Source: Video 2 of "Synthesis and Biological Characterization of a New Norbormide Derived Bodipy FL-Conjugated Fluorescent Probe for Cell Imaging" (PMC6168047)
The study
Norbormide is a rat-selective toxicant that constricts rat peripheral arteries. The authors attach the green fluorophore BODIPY FL to it, giving the probe MC009, and test where the probe goes in living and fixed cells and whether cells tolerate it.

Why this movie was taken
It belongs to the part on the endoplasmic reticulum (ER) in living LX2 cells, a human hepatic stellate cell line; the caption itself says only "cells". Cells were exposed to 100 nM MC009, the only fluorescence shown (green). There is one panel, with no second ER marker and no probe-free control. Confocal live imaging at a single focal plane, one frame every 5 s for about 3 min; the clock at lower right reads min:s, 00:00 to 03:10. The scale bar at upper right is 3 µm.

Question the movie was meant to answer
How is the ER organized in cells carrying MC009, and how, if at all, does its arrangement change over about three minutes?

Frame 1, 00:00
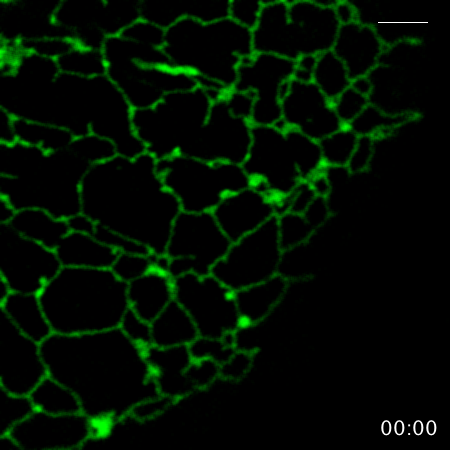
The ER in the thin outer cytoplasm of this LX2 cell is spread as a network of membrane tubules, joined mostly at three-way junctions into polygons from under 1 µm to about 5 µm across. MC009 reveals it, probably by partitioning into its membranes. With no second marker, the ER identity rests on this characteristic architecture. In other animal cells, reticulons and REEPs curve the tubules, atlastin fuses them, lunapark stabilises junctions, and microtubule motors or growing microtubule tips pull out new tubules. This continuous membrane supports protein and lipid synthesis and calcium storage, and reaches other organelles at contact sites.

The network is intact and extended, with no widespread fragmentation or swelling. It ends along a scalloped border toward the signal-free side, presumably near the cell margin, where some tubules project outward with free tips. Other blind-ended branches project into open polygons and could be growing, retracting or leaving the focal plane. Brighter patches at several junctions may be small sheets or clustered tubules. The compact round spots and a thick rod among the tubules are less certain: lipid droplets or another organelle taking up this lipophilic probe are possible.

The time series will test whether tubules extend, fuse, slide or retract, although without a probe-free control it cannot isolate MC009's effect.

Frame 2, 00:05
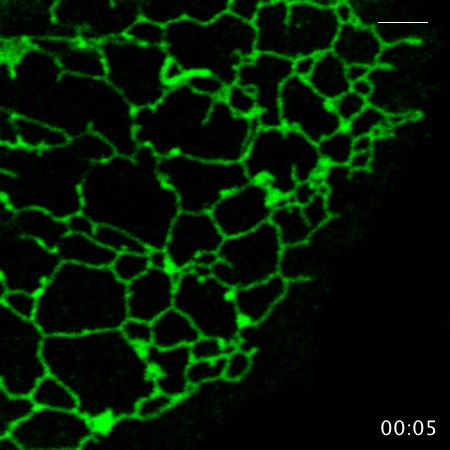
The ER is rewiring individual connections within five seconds, while the network as a whole keeps its layout. A curled blind tubule in the upper-central region now meets its neighbour and closes a small polygon. Lower down, a free-ended branch has given way to a small closed loop with a new blind spur beside it. Elsewhere the narrow gap between two side-by-side tubules has disappeared, leaving a single strand, while another strand now appears doubled. This looks like tubule extension and fusion balanced by junction sliding and loop closure, probably driven by microtubule motors and atlastin, although a single plane cannot exclude tubules moving in and out of focus. Many of the larger polygons and junction patches persist.

The thick rod has shifted and bent into a hook, so a lipid droplet now seems unlikely; it is probably a mitochondrion taking up MC009, which overlaps a mitochondrial dye as well as an ER dye in fly muscle (PMC6453474), or a thick ER element. Signal rises across the whole field in this single step, too abruptly for probe uptake and more like a focus or recording change, so newly visible faint tubules at the margin are not clear evidence of growth.

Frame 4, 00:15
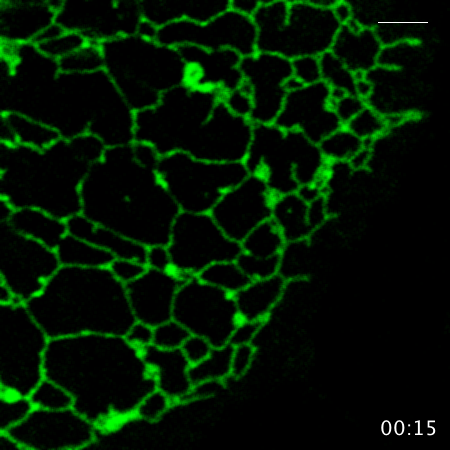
The ER keeps exchanging connections while conserving its overall mesh. In the central network, the paired tubules noted earlier merge progressively into one strand, consistent with zippering or junction sliding, which removes a narrow loop. Lower down, the small loop opens and its blind spur gives way to tubules that cross and subdivide a large polygon. Above it, a junction shifts about 1 µm toward the margin. Together these fit tubule extension with atlastin-type fusion, balanced by loop loss through membrane tension. At the lower margin, a continuous border strand splays apart and leaves a free tip.

Several blind-ended tubules barely change, so remodelling is local; some are perhaps anchored. A bright patch at the lower edge elongates along the border, possibly membrane redistributing within a sheet.

The thick hooked body curls into a ring with a short tail beside a junction patch. Such flexibility favours a mitochondrion, but MC009 alone cannot exclude folded ER.

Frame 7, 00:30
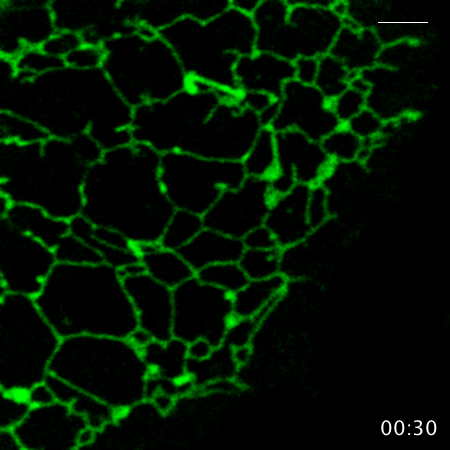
The ER is adding new cross-links by tubule growth and fusion. From a bright junction patch in the central network, a thin tubule grew about 2 µm as a free tip, then joined a junction about 3 µm away within roughly 10 s, and the link is now straighter and thicker. This is the clearest growth-and-fusion sequence so far, with motor-driven sliding or microtubule-tip attachment probably supplying the pull and atlastin the fusion. Just below, a second spur bridged a large polygon, and its attachment then slid.

Patches are also mobile: one shifts about 2.5 µm inward, and the elongated patch at the lower border breaks into beads and small loops, leaving a compact remnant. This suggests sheet-like membrane converting to tubules, though focus could contribute. Paired strands along the margin may follow shared microtubules, while some blind tubules remain nearly fixed.

The curled thick body opens into a hook, then a straighter, slimmer rod with a bright bent end. It remains ambiguous between a mitochondrion and folded ER.

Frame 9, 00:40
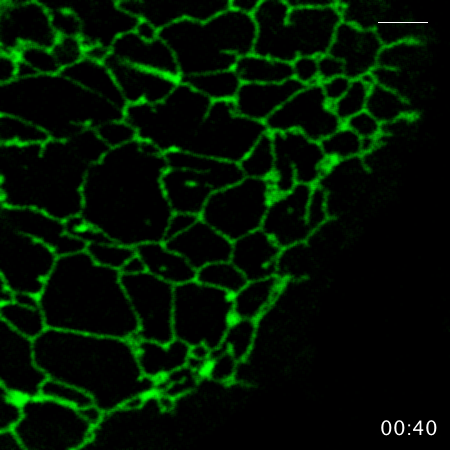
The cell is hauling a thick rod inward through an ER that keeps rewiring. Once straightened, the rod travels lengthwise about 2.7 µm in 5 s, away from the margin. That is fast enough for microtubule-motor transport, dynein being likely, and it makes a mitochondrion more plausible than folded ER. A thin tubule now joins its trailing end, perhaps towed through a contact site, though overlap could look the same.

A bright patch in the central network probably makes a similar run: it leaves its place at 00:35, and a patch of the same brightness lies about 3 µm further inward along the same parallel tubules at 00:40, with plain thin junctions left behind. It could be sheet membrane or an attached organelle.

The ER's links vary in lifetime. In the central network, a tubule spans a polygon at 00:35, but by 00:40 only a blind branch remains, consistent with detachment and retraction or loss of focus. At the margin, paired strands draw together and become one along their lower part. Two patches near the lower border shift, one pausing after its first jump. A knob in the central network separates from its tubule and drifts inward, so it may be a separate vesicle.

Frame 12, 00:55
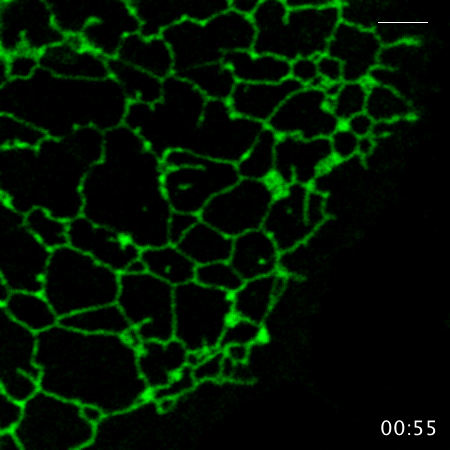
The ER has built a new cross-link across a large polygon near the lower margin. At 00:45 a branch more than 3 µm long runs beside the existing tubule; by 00:50 its tip has overshot the opposite wall. By 00:55 the tubule joins that wall about 1.5 µm further along, while a blind spur remains nearer a junction patch. A crossing thus seems to have resolved into separate junctions, probably by atlastin-type fusion and sliding. The initial growth, at least 0.7 µm/s, suits motor-driven sliding along an existing microtubule, the commonest form of ER movement in other cultured cells (PMC7090928), although peeling from the older strand is possible.

Bright patches travel in bursts and in both directions. One moves about 4 µm to the cell border in 10 s, then nearly stops. In the central network, the patch that probably ran inward at 00:40 turns back and jumps about 2.5 µm outward by 00:50. They may be small sheets or attached organelles. At the lower interior edge of the view, a large patch and its thick strand give way to thin tubules, perhaps by leaving the field.

The thick rod continues inward at 00:45, then is lost among interior patches, perhaps out of focus; a thin tubule lies along its former path.

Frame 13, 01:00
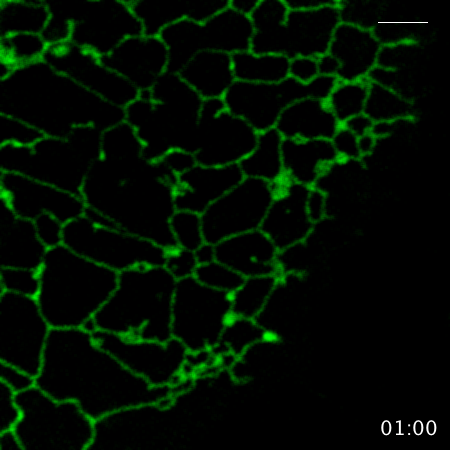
The ER shows its largest rearrangement so far, shedding some links while making others. Toward the lower interior, a narrow triangular polygon almost closes: its two converging tubules become one strand for about 2 µm, and its far wall slides inward. This fits zippering and junction sliding, which shorten the membrane path under tension. Nearby, a tubule's attachment shifts about 2 µm along its neighbour, while a blind-ended branch there seems to have been replaced by a longer bridge.

The bright central patch moves a further 3 µm or so toward the margin, and a thin tubule now trails behind it. A second long, straight tubule appears across a formerly open polygon further inward. Both probably follow microtubules, with kinesin a candidate for the outward movement, although the second could have entered focus.

Every part of the network changes more than in earlier 5 s steps, about as much as it earlier changed in 15–20 s. Signal also dims across the whole field, as it did in the very first frame, so the recording may have paused here; a real burst is possible, but speeds across this step are uncertain. The dimming may also explain why a large central polygon loses continuity at two walls, leaving blunt ends, rather than true detachment. The ER does not fragment widely.

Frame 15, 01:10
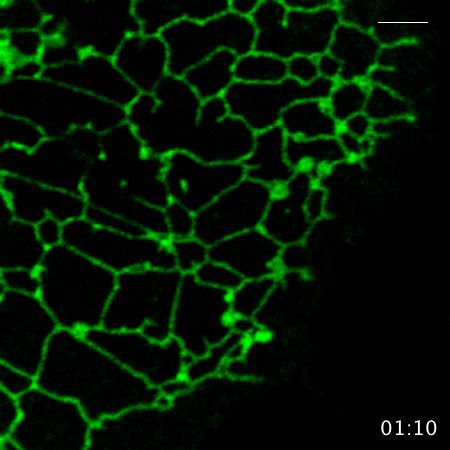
The ER is breaking up sheet-like membrane while it removes small loops and builds new links. Near the margin, a large perforated patch becomes two-lobed at 01:05, then separates into two bodies about 2.4 µm apart as one of them moves toward the cell edge. Toward the lower interior, another patch slides inward along a tubule by about 3 µm in 10 s, slow enough for motor-driven or tension-driven membrane flow. A crowded tangle at the lower border resolves into cleaner tubules and loops.

In the central network, a loop about 1 µm wide collapses by 01:05, probably by junction sliding under tension. By 01:10 a new cross-link runs from the patch where two long parallel tubules converge, and a blind tubule about 2 µm long appears nearby, fitting growth along microtubules.

An isolated-looking segment and one of the walls that looked broken at 01:00 are continuous by 01:05, when the signal recovers across the field, so those gaps were probably dim or out-of-focus tubule rather than detachment.

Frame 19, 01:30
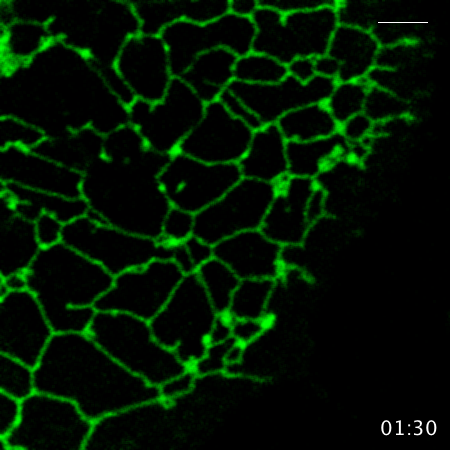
The ER is trading links again, opening very large polygons toward the interior while subdividing others. There, one long tubule's attachment slides more than 3 µm until it lies almost parallel to its neighbour, and two long parallel strands become one along most of their length. Both fit tension-driven sliding and zippering. A link from the blind tubule noted at 01:10 spans a polygon at 01:15 but is gone by 01:20.

In the central network, a branch emerges from a junction patch by 01:15 and by 01:20 meets a formerly blind tubule, probably through atlastin-type fusion; the link lasts to 01:30. That tubule was therefore not permanently anchored. A second straight spur, about 2 µm long, stands beside it at 01:20 and is gone by 01:25, so growth does not always end in a join.

Near the lower margin, a small bright knob moves about 2.5 µm past a larger one. A tubule's end leaves its junction and appears on the knob at 01:25, suggesting towing by a motor-driven patch or attached organelle.

Of the two bodies that had separated by 01:10, one holds its place while the other moves about 1 µm further toward the margin and joins a different patch there by 01:15, so bright membrane, or an organelle on it, is handed from patch to patch.

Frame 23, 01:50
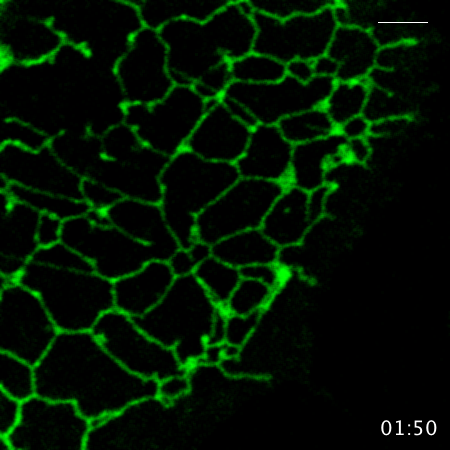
The ER's clearest change is patch-led remodelling in opposite directions. A bright patch in the central network leaves its junction after 01:35 and travels inward about 4.5 µm by 01:45, then nearly stops. The tubule that ended on it is left with a free tip that holds its position. Meanwhile, the bright body that had stopped at the cell border by 00:55 creeps about 3 µm along the border and joins another patch; membrane trailing behind it becomes a continuous strand by 01:50. Both fit motor transport, with dynein a candidate for the faster inward run, though sheet membrane and an attached organelle look alike here.

New links form too. At 01:35 a tubule spans the large central polygon, and at 01:40 a thin, straight tubule about 3.5 µm long reaches toward the marginal patch, where a new polygon later closes. Balancing this, the small central loop opens, a nearby attachment slides about 2 µm, and the link to the interior sheet-like mass is lost by 01:45, through detachment or loss of focus.

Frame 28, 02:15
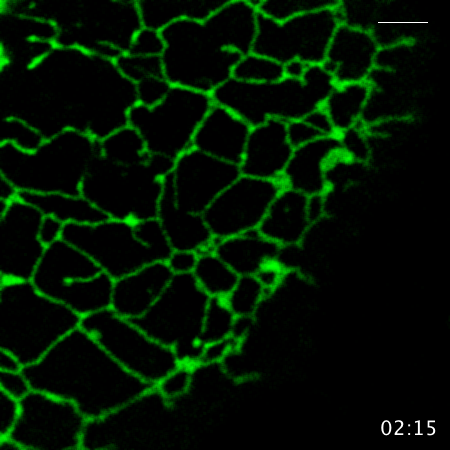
The ER joins an interior branch to the peripheral network while it slides junctions together elsewhere. Near the sheet-like mass, a thick free tip advances nearly 2 µm, touches the network faintly at 02:00 and is clearly joined by 02:05, as one of its other arms draws away from the mass, separating fully by 02:10. By 02:15 thin links subdivide the adjoining polygon. Pulling along microtubules and atlastin fusion are probable.

Toward the lower interior, a wall about 2 µm long shrinks through a small triangular loop into one junction by 02:05, fitting tension-driven sliding. Just above, a cross-link detaches by 02:00, and its hooked end stays free.

A straight tubule about 8 µm long appears by 01:55 between the central network and margin, fast enough that refocusing may contribute. Its inner attachment then slides outward about 3 µm.

The patch that probably ran inward earlier pauses, then jumps nearly 2 µm back outward after 02:10. Its tubule's base follows while the blind tip stays put, suggesting tip anchoring and bidirectional transport.

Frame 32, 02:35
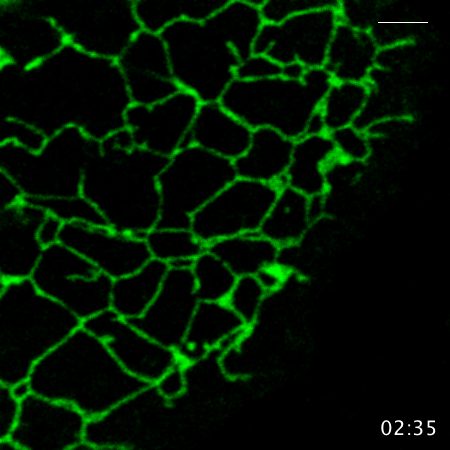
The ER is testing links in the central network, keeping some and losing others. A blind tubule lengthens until it appears to meet a short spur at 02:20, but it is gone by 02:25, through failed fusion, retraction or loss of focus. By 02:30 a tubule about 2.5 µm long bridges the same polygon lower down, and it persists. Beside it, the bright patch spreads into a thick strand while its attachment shifts about 1.5 µm along a wall, as if stored membrane were feeding tubules.

Junctions also rearrange under tension. A crowded central junction splits steadily from 02:25 into two three-way junctions about 1.3 µm apart, the geometry that best balances tubule tension. Toward the lower interior, a polygon shrinks to a ring about 1 µm wide, and near the upper margin a small triangular loop closes by 02:35.

The interior branch stays connected, but most of the thin links subdividing its polygon fade, so those were short-lived or barely in focus.

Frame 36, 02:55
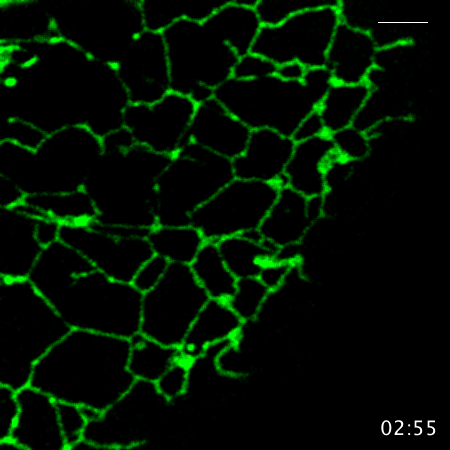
The ER is both adding and closing polygons near the lower margin, so connectivity turns over while the mesh persists. A blind tubule from the central network inches across a gap of under 1 µm, meets a junction by 02:50 and stays joined, which fits atlastin-type fusion succeeding where the earlier contact at 02:20 did not last. Beside it, two converging walls zip into one strand about 2 µm long between 02:45 and 02:50. Just inward, a tubule's attachment has slid about 3 µm along its neighbour, enlarging one polygon and shrinking another. Tension probably drives both changes.

The small ring toward the lower interior closes by 02:45, completing its collapse, as a new tubule subdivides the polygon nearby. A bright patch in the central network moves inward about 1.5 µm, then slows, a burst consistent with motor transport.

The interior branch appears to lose its thick arm, now an isolated segment, and another link looks broken by 02:55. From 02:45, however, faint signal drops out across the whole field and many tubules look beaded, so a recording change or loss of focus could produce such gaps without real severing.

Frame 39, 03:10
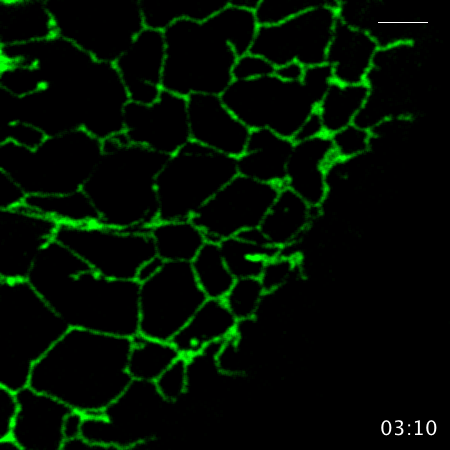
The ER tidies crowded membrane into single tubules and links while some polygons narrow. At the lower margin, a sheet-like patch flattens but keeps most of its area, the folded membrane beside it resolves into one clean tubule, and a neighbouring tubule's attachment slides inward about 1 µm. A round spot beside the patch stays separate, so it may be a vesicle or lipid droplet. In the central network, another patch spreads along parallel tubules, consistent with membrane flowing from sheet to tubules. Just below, a small polygon narrows as its walls approach, probably under tension.

Toward the interior, a formerly blind tubule is linked across a large polygon by 03:05, suggesting growth and fusion. Near the sheet-like mass, a knob advances about 2 µm outward with a tubule behind it, fitting motor-driven tip pulling. The thick arm that looked isolated at 02:55 again touches the mass, and a nearby broken link looks continuous, so that severing was probably only apparent.

Across three minutes, the ER remakes local links yet keeps an extended mesh, but the mesh has become coarser and each 5 s now changes less of it than at the start. Without a probe-free control, MC009's influence remains untested.

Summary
The ER of this LX2 cell is a network of membrane tubules, revealed by MC009, that remakes individual links within seconds while its extended mesh persists. Tubules grow and join neighbours: one extends from a central junction patch and links to another junction by 00:30, and another bridges a marginal polygon at 00:45–00:55. Links are also lost as small loops collapse (01:05, 02:45), walls zip together (01:00, 02:45–02:50) and attachments slide 3 µm or more. From other cells, motors or growing microtubule tips probably pull tubules, atlastin fuses them, and membrane tension shortens them; none of these was tested here.

Bright patches travel in bursts in both directions, inward at 00:40 and 01:35–01:45 and back outward at 00:50 and after 02:10, and some spread into tubules (02:35, 03:10). A thick rod moves inward about 2.7 µm in 5 s at 00:40. Over the movie the mesh coarsens and its remodelling slows.

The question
The movie answers this partly. The organization is clear: in the thin peripheral cytoplasm, MC009 marks a polygonal tubular network with three-way junctions, small sheet-like patches and blind ends, visible from 00:00 to 03:10. The change is also clear: local links are gained, slid and lost, without widespread fragmentation or swelling. It is not steady. The share of tubule length displaced by more than about 0.25 µm in 5 s falls from about 12% (00:05–00:55) to 5–8% (01:35–02:40), and closed polygons fall from about 56 to about 40 between 00:05 and 02:35. Event rates are less certain: one plane every 5 s cannot always separate remodelling from focus change, the unusually large, dim step at 00:55–01:00 may hide a pause in recording, and faint signal drops out at 02:20–02:25 and from 02:45, making some tubules look broken. ER identity rests on architecture, without a second marker. MC009's effect is not answered at all, because there is no probe-free control or pre-exposure recording, and only part of one cell is shown.

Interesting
1. Two marginal projections keep their tips within about 1 µm from 00:00 to 03:10 while polygons behind them reorganize. They may be anchored at plasma-membrane contacts or adhesions. Persistence is fairly certain; anchoring is a guess. Test with ER–plasma membrane tether and adhesion markers, TIRF imaging and tether knockdown.

2. The mesh coarsens as it slows: median polygon area rises from about 1.4 to 3.5 µm² between 00:05 and 02:35, among frames recorded alike, and successive frames grow more similar. Fewer new tubules with continued loop closure would do both, but a light or probe effect, focus drift or ordinary fluctuation could too. The trend is fairly certain in this plane; its cause is unknown. Test in volumetric movies of many cells, with an ER-targeted protein, with and without MC009, at varied light doses.

3. The fast rod and the bursting patches may be organelles that tow ER, or thick ER membrane itself. The movement is certain, the identity is not. A mitochondrion is likely for the rod: in the study's uptake movie MC009 also lights thick, mitochondrion-like rods in LX2 cells, and in fly muscle it overlaps mitochondrial and lipid-droplet dyes but not a lysosomal one (PMC6453474). Elsewhere, moving endosomes and lysosomes pull out ER tubules (PMC8472773). Test with mitochondrial, endosomal, lysosomal and lipid-droplet markers, and with nocodazole or dynein inhibition.

